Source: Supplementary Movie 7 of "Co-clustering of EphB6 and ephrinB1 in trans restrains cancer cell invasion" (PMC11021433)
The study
The authors co-culture human cells expressing EphB6, an Eph receptor without kinase activity, with cells expressing the membrane-bound ligand ephrinB1, and image live what happens where the two cell types meet.

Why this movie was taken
Most of the other co-cultures used MDA-MB-231 breast cancer cells for both partners; here the ligand partner is a different cell line. Cyan is wild-type EphB6 tagged with mNeonGreen, in MDA-MB-231 cells. Magenta is mTagRFP-Membrane-1, which marks the plasma membrane of HEK293 cells expressing untagged ephrinB1; magenta therefore shows HEK293 membrane, not ephrinB1 itself. Live lattice light-sheet microscopy, shown as maximum-intensity projections in a single two-colour panel after a title card. A clock is printed at top left, apparently h:min:s, reading 01:09:43 in the last frame; the frame interval is not stated. A scale bar is at lower right; its length is not stated.

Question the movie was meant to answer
What happens to the EphB6 signal and to the membranes of the two cell types where they meet, over time?

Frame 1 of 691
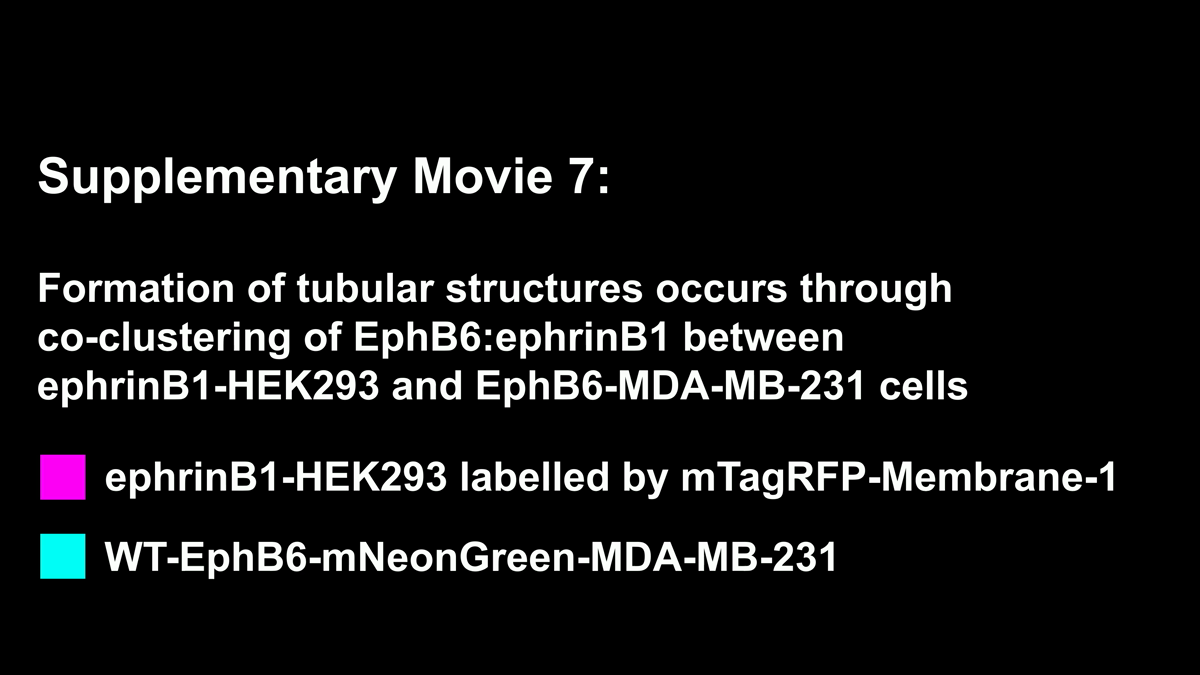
Two human cell types are about to meet through a receptor and ligand that are both anchored in membranes, so binding can occur only where the cells touch. The MDA-MB-231 breast cancer cells carry EphB6-mNeonGreen, and the HEK293 cells carry untagged ephrinB1, with their plasma membrane marked by mTagRFP-Membrane-1. In other Eph–ephrin pairs, binding across the contact gathers receptor and ligand into clusters. These signal into both cells, typically driving repulsion or adhesion, and the tethered complexes must be cleaved or pulled whole into one cell (trans-endocytosis) before the membranes can part. EphB6 has no kinase activity, so any response on its side probably depends on clustering, adaptor proteins or partner Eph receptors.

The experiment asks whether EphB6 concentrates at these contacts and how both membranes deform there. EphB6 clustering can be read directly, but ephrinB1 clustering cannot, because the HEK293 label follows membrane only; a bright patch of it could equally be folded or overlapping membrane.

No cells are visible yet, so their starting state is unknown. This frame is a title card stating the authors' conclusion, that EphB6:ephrinB1 co-clustering forms tubular structures, which the coming frames must be judged against.

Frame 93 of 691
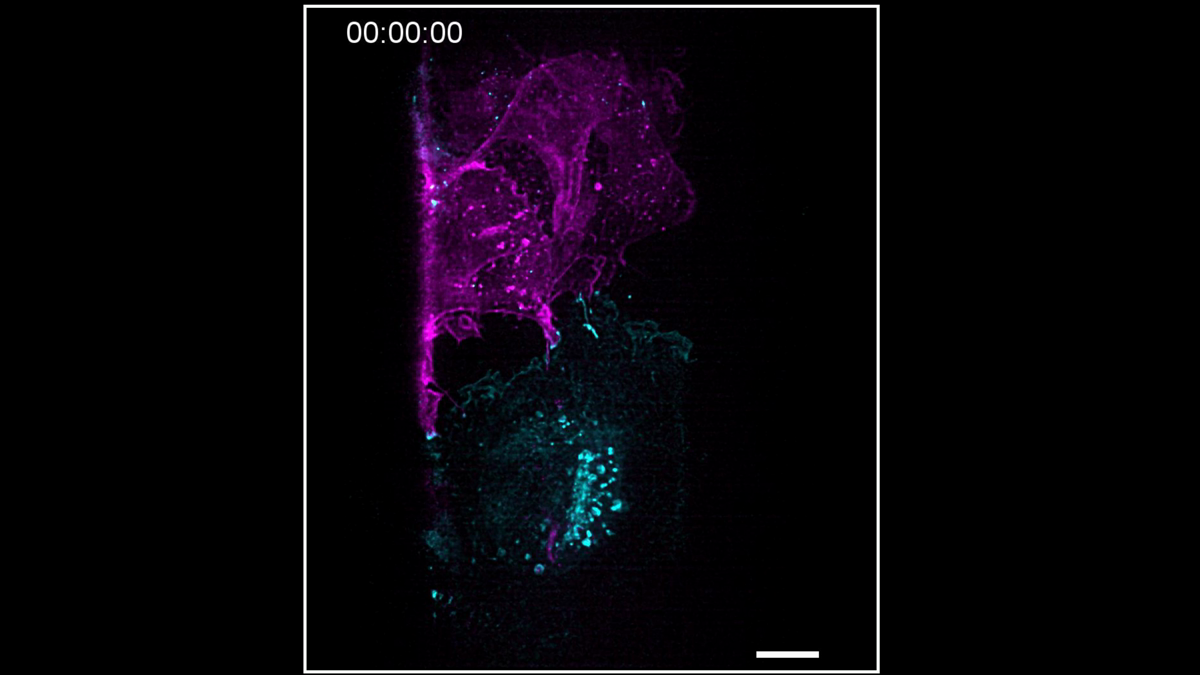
The two cell types are already touching when the clock starts, so this movie will not show first contact. The MDA-MB-231 cell faces its neighbours with a thin, ruffled edge, where EphB6 is faint. EphB6 is much brighter in short rods and spots where HEK293 processes reach that edge, as expected if ephrinB1 binding traps the receptor there, though folded membrane could also brighten it. Elsewhere a gap still separates the cells, crossed by HEK293 protrusions.

The brightest EphB6 lies inside the MDA-MB-231 cell, in a group of vesicles, some ring-shaped. These are probably endosomes or lysosomes, but newly made receptor in the secretory pathway could look similar. EphB6 spots over the HEK293 cells, and HEK293 membrane streaks over the EphB6 cell, could be material transferred earlier or simply overlap in the projection. The bright vertical band along one side is probably the edge of the imaged volume, so it should not be read as a contact.

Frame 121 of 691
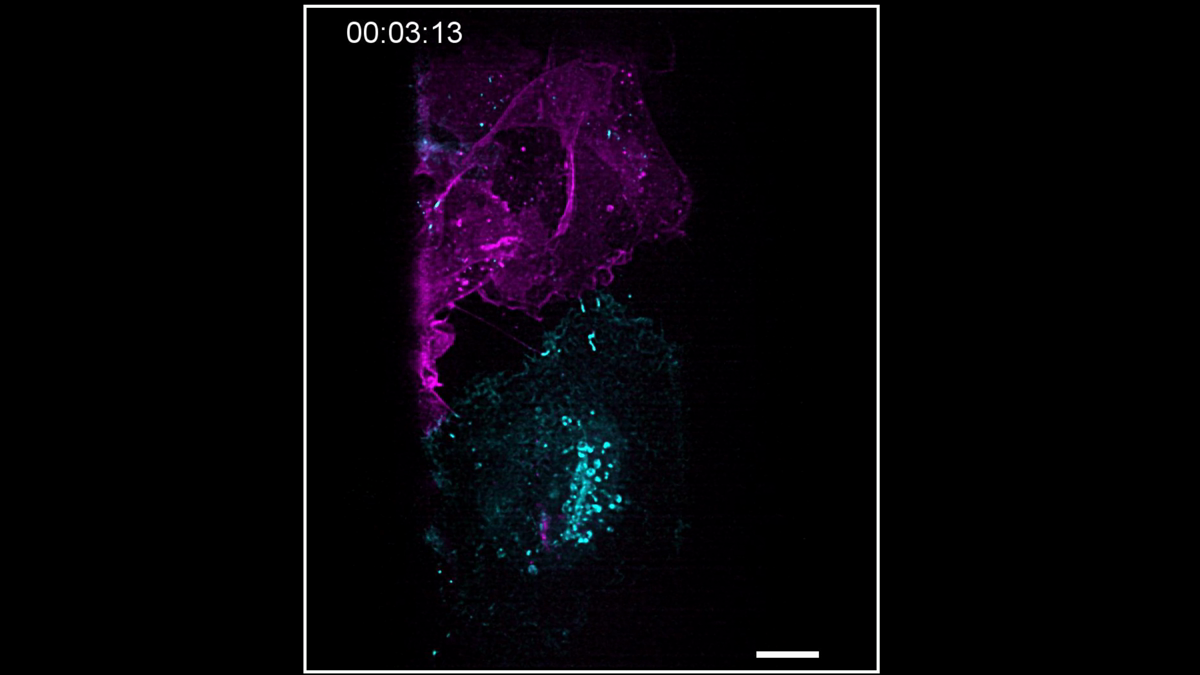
One HEK293 process loses its grip on the MDA-MB-231 cell, but the contact does not fully break. Between about 0:50 and 1:32 the thick process pulls back, leaving a thin membrane thread that still ends on a bright EphB6 patch at 3:13. That patch therefore probably holds the two membranes together, as expected if receptor–ligand complexes there remain uncut. The withdrawal could be ephrinB1-driven repulsion or ordinary protrusion turnover; neighbouring HEK293 membrane keeps ruffling close to the EphB6 cell, so there is no general retreat.

Nearby, EphB6 first forms a longer, nearly continuous rod running inward from the MDA-MB-231 edge, then by 3:13 separates into short pieces at the margin and another further in. A ligand-bound tubule that stretches and breaks would look like this, but so would a bending or out-of-line membrane fold. Little HEK293 membrane is visible along the rod, and uptake of the inner piece is unproven. The internal vesicles stay clustered.

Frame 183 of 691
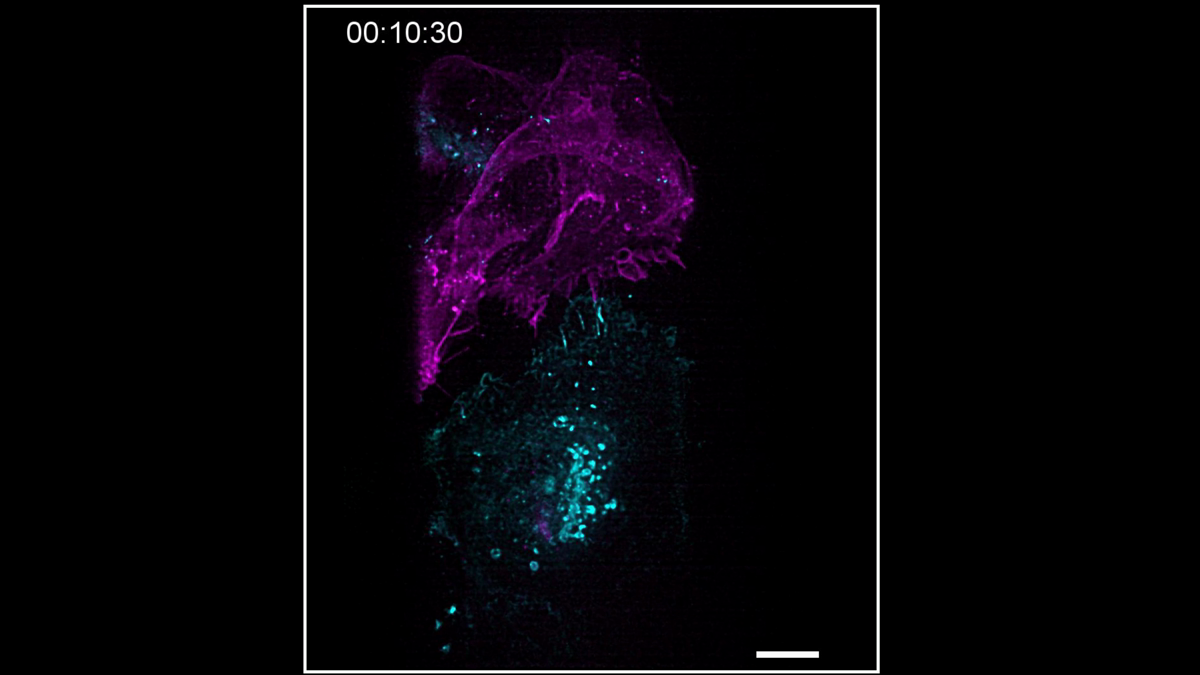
The MDA-MB-231 cell keeps making EphB6-rich rods at this contact, and pieces shed from them now move inward. By 4:20 the inner piece of the first rod has given way to separate spots. One can be followed: it drifts about 0.3 scale bar until 6:45, then covers roughly 0.8 of a bar in about 70 s and reaches the leading vesicles by about 8:10. This fits an endocytic carrier that first moves with the cortex and then engages motors, although fusion is not seen. New rods lengthen inward by about 7:00, one sheds another inner piece between 8:37 and 8:51, and by 10:30 several lie roughly parallel. At least one lines up with a thin HEK293 process, which supports tubules forming where ephrinB1-bearing protrusions engage EphB6.

The long thread lets go of the margin. From about 6:45 to 7:27 its bright EphB6 end slides outward along it, leaving a fainter link to the margin; the thread then shortens and has recoiled to a stub by 10:30. EphB6 was therefore probably pulled off toward the HEK293 cell. Elsewhere contact continues, and the HEK293 margin changes from ruffles to more spikes, without wholesale repulsion.

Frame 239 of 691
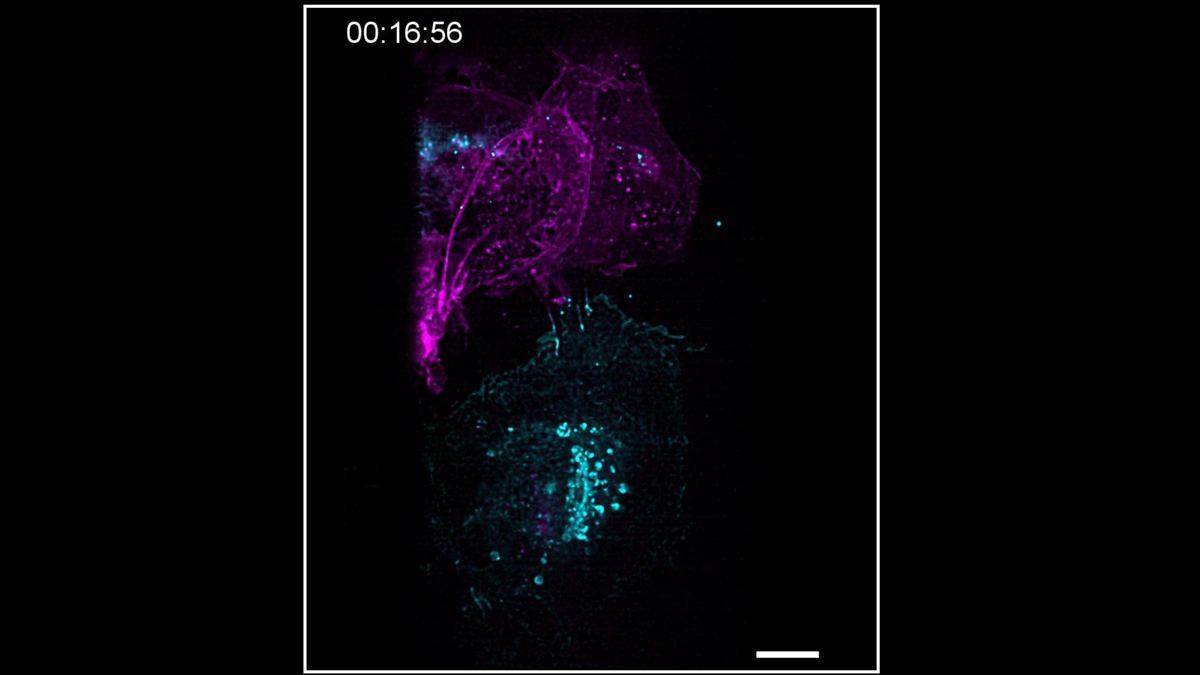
A HEK293 process engages the MDA-MB-231 margin and then withdraws, drawing the contact out into EphB6-rich tethers. The existing rods shorten by 13:43. A broad HEK293 lobe then reaches over the margin by 14:50, with EphB6 tracing its outline, narrows to a tapered process by 15:49, and by 16:56 has pulled back to thin threads crossing the gap. HEK293 membrane and EphB6 overlap on the lobe and along at least one thread. This is stronger evidence than the earlier rods that tubules involve both cells, although overlap in projection is not excluded.

Receptor–ligand clusters probably hold the membranes together while the HEK293 cell's actomyosin retracts the process, so pulling may shape the tubules. Whether EphB6 lies on tubes drawn from its own cell or has been torn onto HEK293 membrane is unresolved.

Fewer EphB6 spots now lie between margin and vesicles, so inward traffic, if that is what they were, has slowed. The HEK293 edge beside the contact loses its spikes and smooths.

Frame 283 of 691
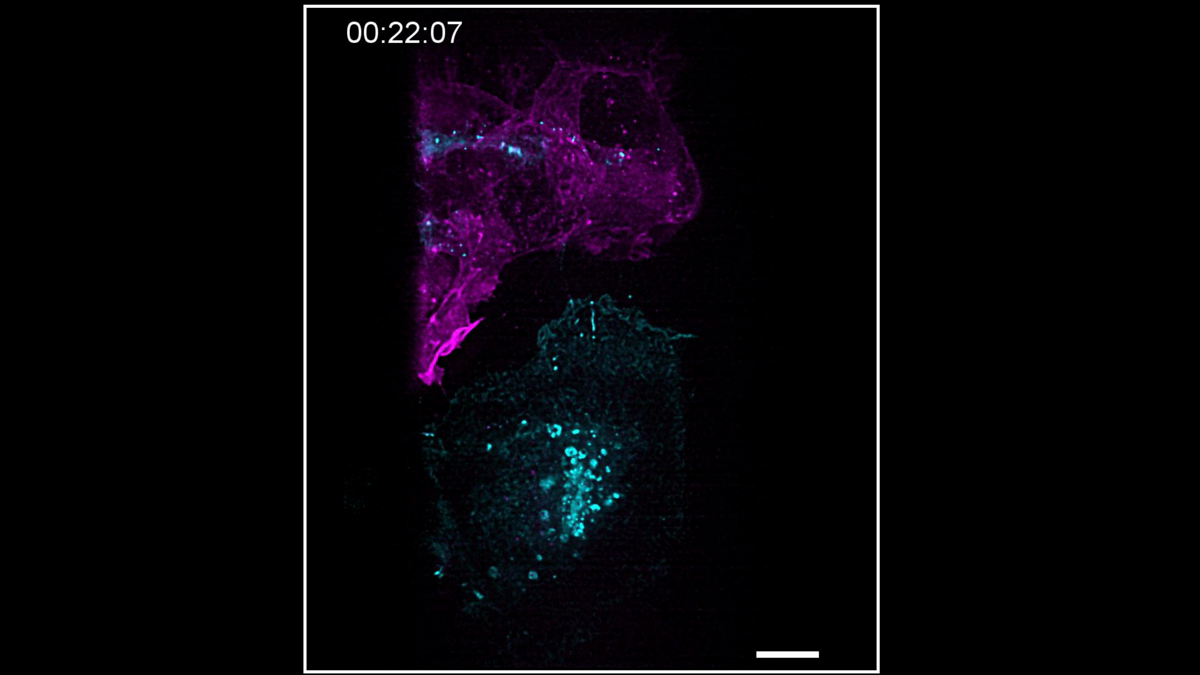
The HEK293 cell repeats the reach-and-withdraw cycle, and this time the main contact parts. Two prongs touch the MDA-MB-231 margin at 18:37, one process still meets EphB6 rods at 19:36, and from about 20:03 it retracts. An EphB6 rod overlapping HEK293 membrane leaves with it and is drawn into a tether that spans the gap at 20:59 and no longer does by 22:07. The bright outer part stays at the HEK293 edge, so EphB6 is probably torn away toward the ligand cell. In EphB2–ephrinB1 co-cultures whole complexes are taken up in both directions (PMC6781437); uptake is not shown here. The MDA-MB-231 edge stays put and keeps ruffling, so the HEK293 side does most of the withdrawing, whether through ephrinB1 reverse signalling or ordinary protrusion turnover.

Another EphB6 rod persists on the MDA-MB-231 side at 22:07, after its visible HEK293 attachment is gone. Continuous pulling is therefore probably not needed to maintain a rod for minutes, though it may help form one. The rod on the earlier tether breaks by about 17:30, and its inner piece drifts inward as a spot, later joined by a second, consistent with endocytic carriers.

Farther along, the HEK293 membrane spreads into a bright, folded ruffle, so its retreat is local.

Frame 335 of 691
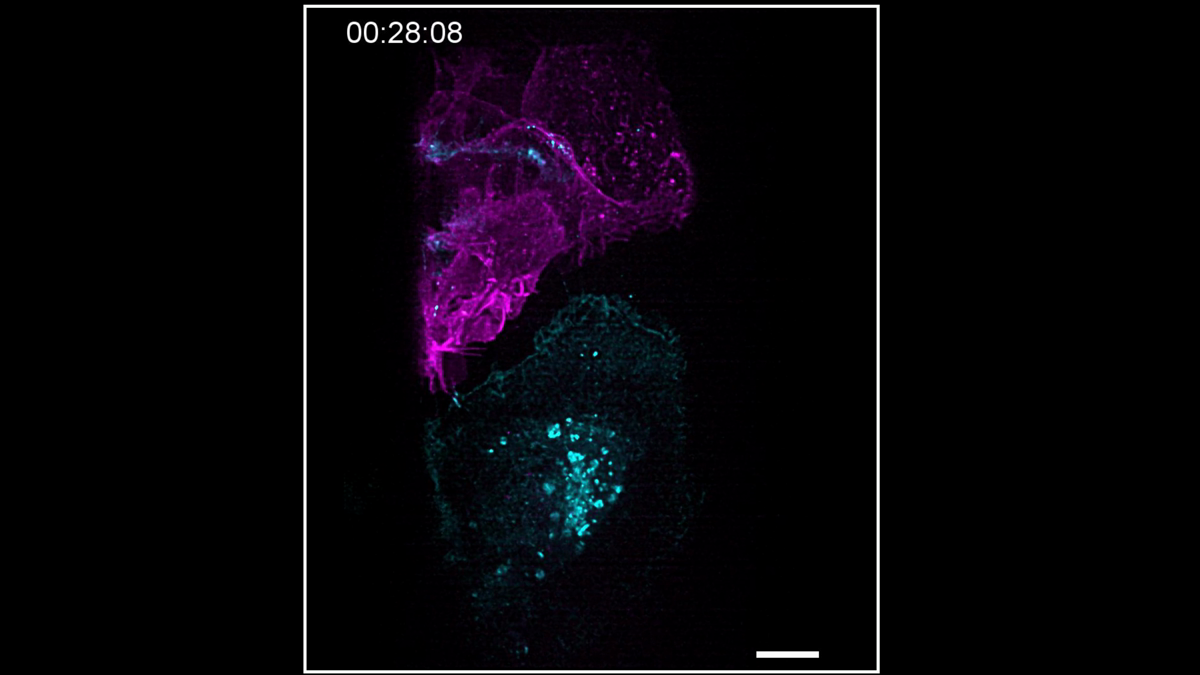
Without a HEK293 partner, the EphB6 rod on the MDA-MB-231 side does not last. It is still a rod at 23:14, shortens by 24:13, curls into a compact piece by 25:12 and is one or two spots from 26:02, lying inside a margin now largely free of rods. My earlier inference therefore needs limiting: a rod outlasts visible attachment by minutes, but probably needs renewed ligand engagement or pulling to persist. Collapse into an endocytic carrier fits, though fission is not shown directly. An earlier piece goes further: the spot from the broken tether hovers below the margin until about 24:00, then crosses most of a scale bar and lies against the clustered vesicles by about 26:20.

Meanwhile the contact shifts sideways. A neighbouring HEK293 lobe reaches the MDA-MB-231 edge by 23:14, with EphB6 brightening at its tip, spreads there by about 23:46, then folds back into ruffles by 25:12 and later extends spikes. Short EphB6 rods remain where it touched, still near HEK293 spikes at 28:08. EphB6 enrichment thus follows the site of contact, supporting ligand-driven clustering, although membrane overlap could contribute.

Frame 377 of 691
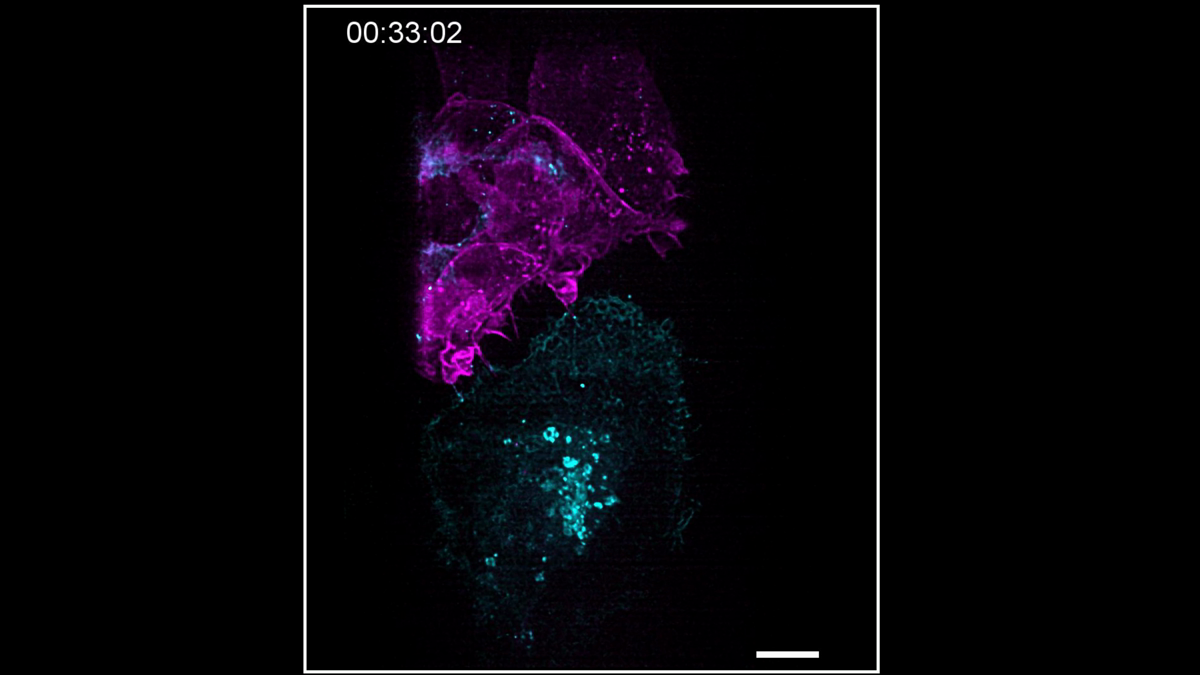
The HEK293 cell re-engages near the site it left, showing that its earlier withdrawal did not stop it probing. A thin process crosses toward the most protruding part of the MDA-MB-231 margin at 31:30, and by 33:02 a folded HEK293 lobe reaches the edge. Only small EphB6 spots mark this contact, with no long rod yet, so rods may need more time, denser binding or pulling.

At the other contact, short EphB6 rods persist while the HEK293 lobe spreads, then folds into a compact ruffle still joined by fine threads. Continued rods beside a persistent partner fit the idea that engagement maintains them.

Inside the margin, the remnants of the collapsed rod have become one spot, which drifts steadily toward the clustered vesicles by about half a scale bar. This strengthens the endocytic-carrier reading, although actin flow could also carry a surface cluster inward.

Among the HEK293 cells, a gap opens with EphB6 along its border; this could be transferred receptor or part of another EphB6 cell.

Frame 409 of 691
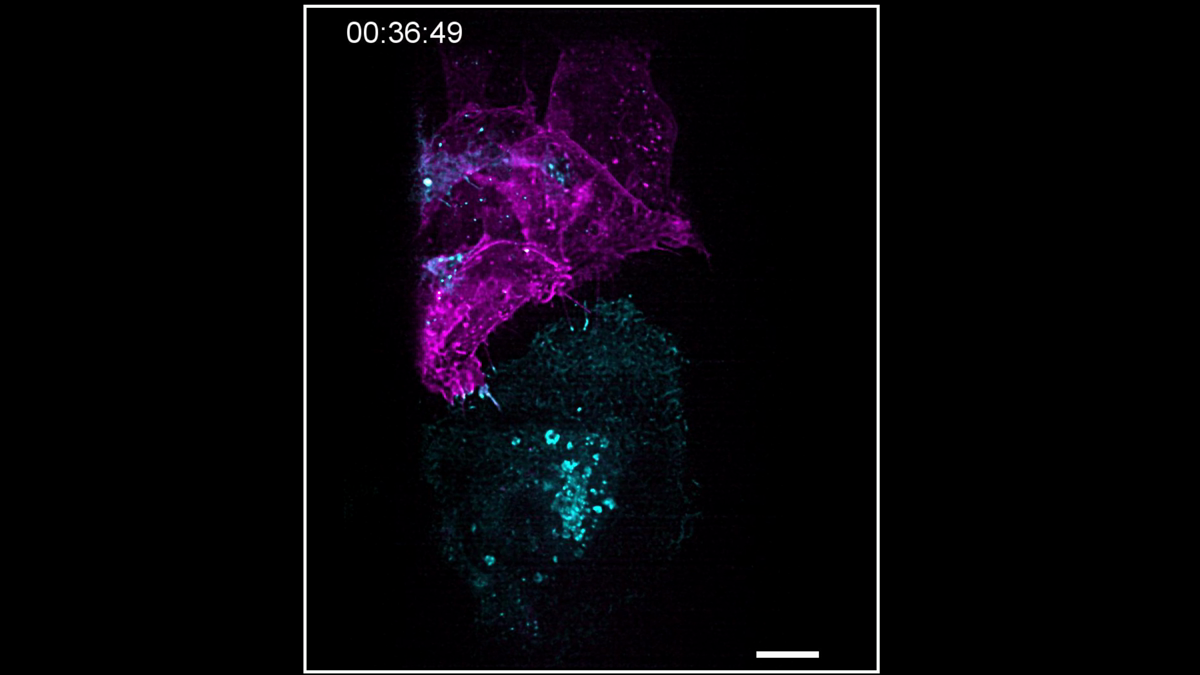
Both contacts now build EphB6-rich structures, and at one of them the two labels clearly overlap. Beside the persistent HEK293 lobe, a stub carrying EphB6 and HEK293 membrane appears by about 35:00, branches by 36:24 and becomes a tapered spike pointing over the MDA-MB-231 cell at 36:49. This is better evidence than the earlier rods that a tubule can contain membrane from both cells, though a HEK293 protrusion lying against EphB6 membrane would look the same in projection.

At the re-engaged site, the HEK293 lobe pulls back by 34:26, leaving fine threads. The EphB6 spots there become two short rods aligned with those threads. Rods thus form within minutes of renewed contact and as the process thins, consistent with traction on receptor–ligand clusters drawing membrane out.

Among the HEK293 cells, the EphB6-positive strand withdraws into a patch with fine processes, favouring part of another EphB6 cell over scattered transferred receptor.

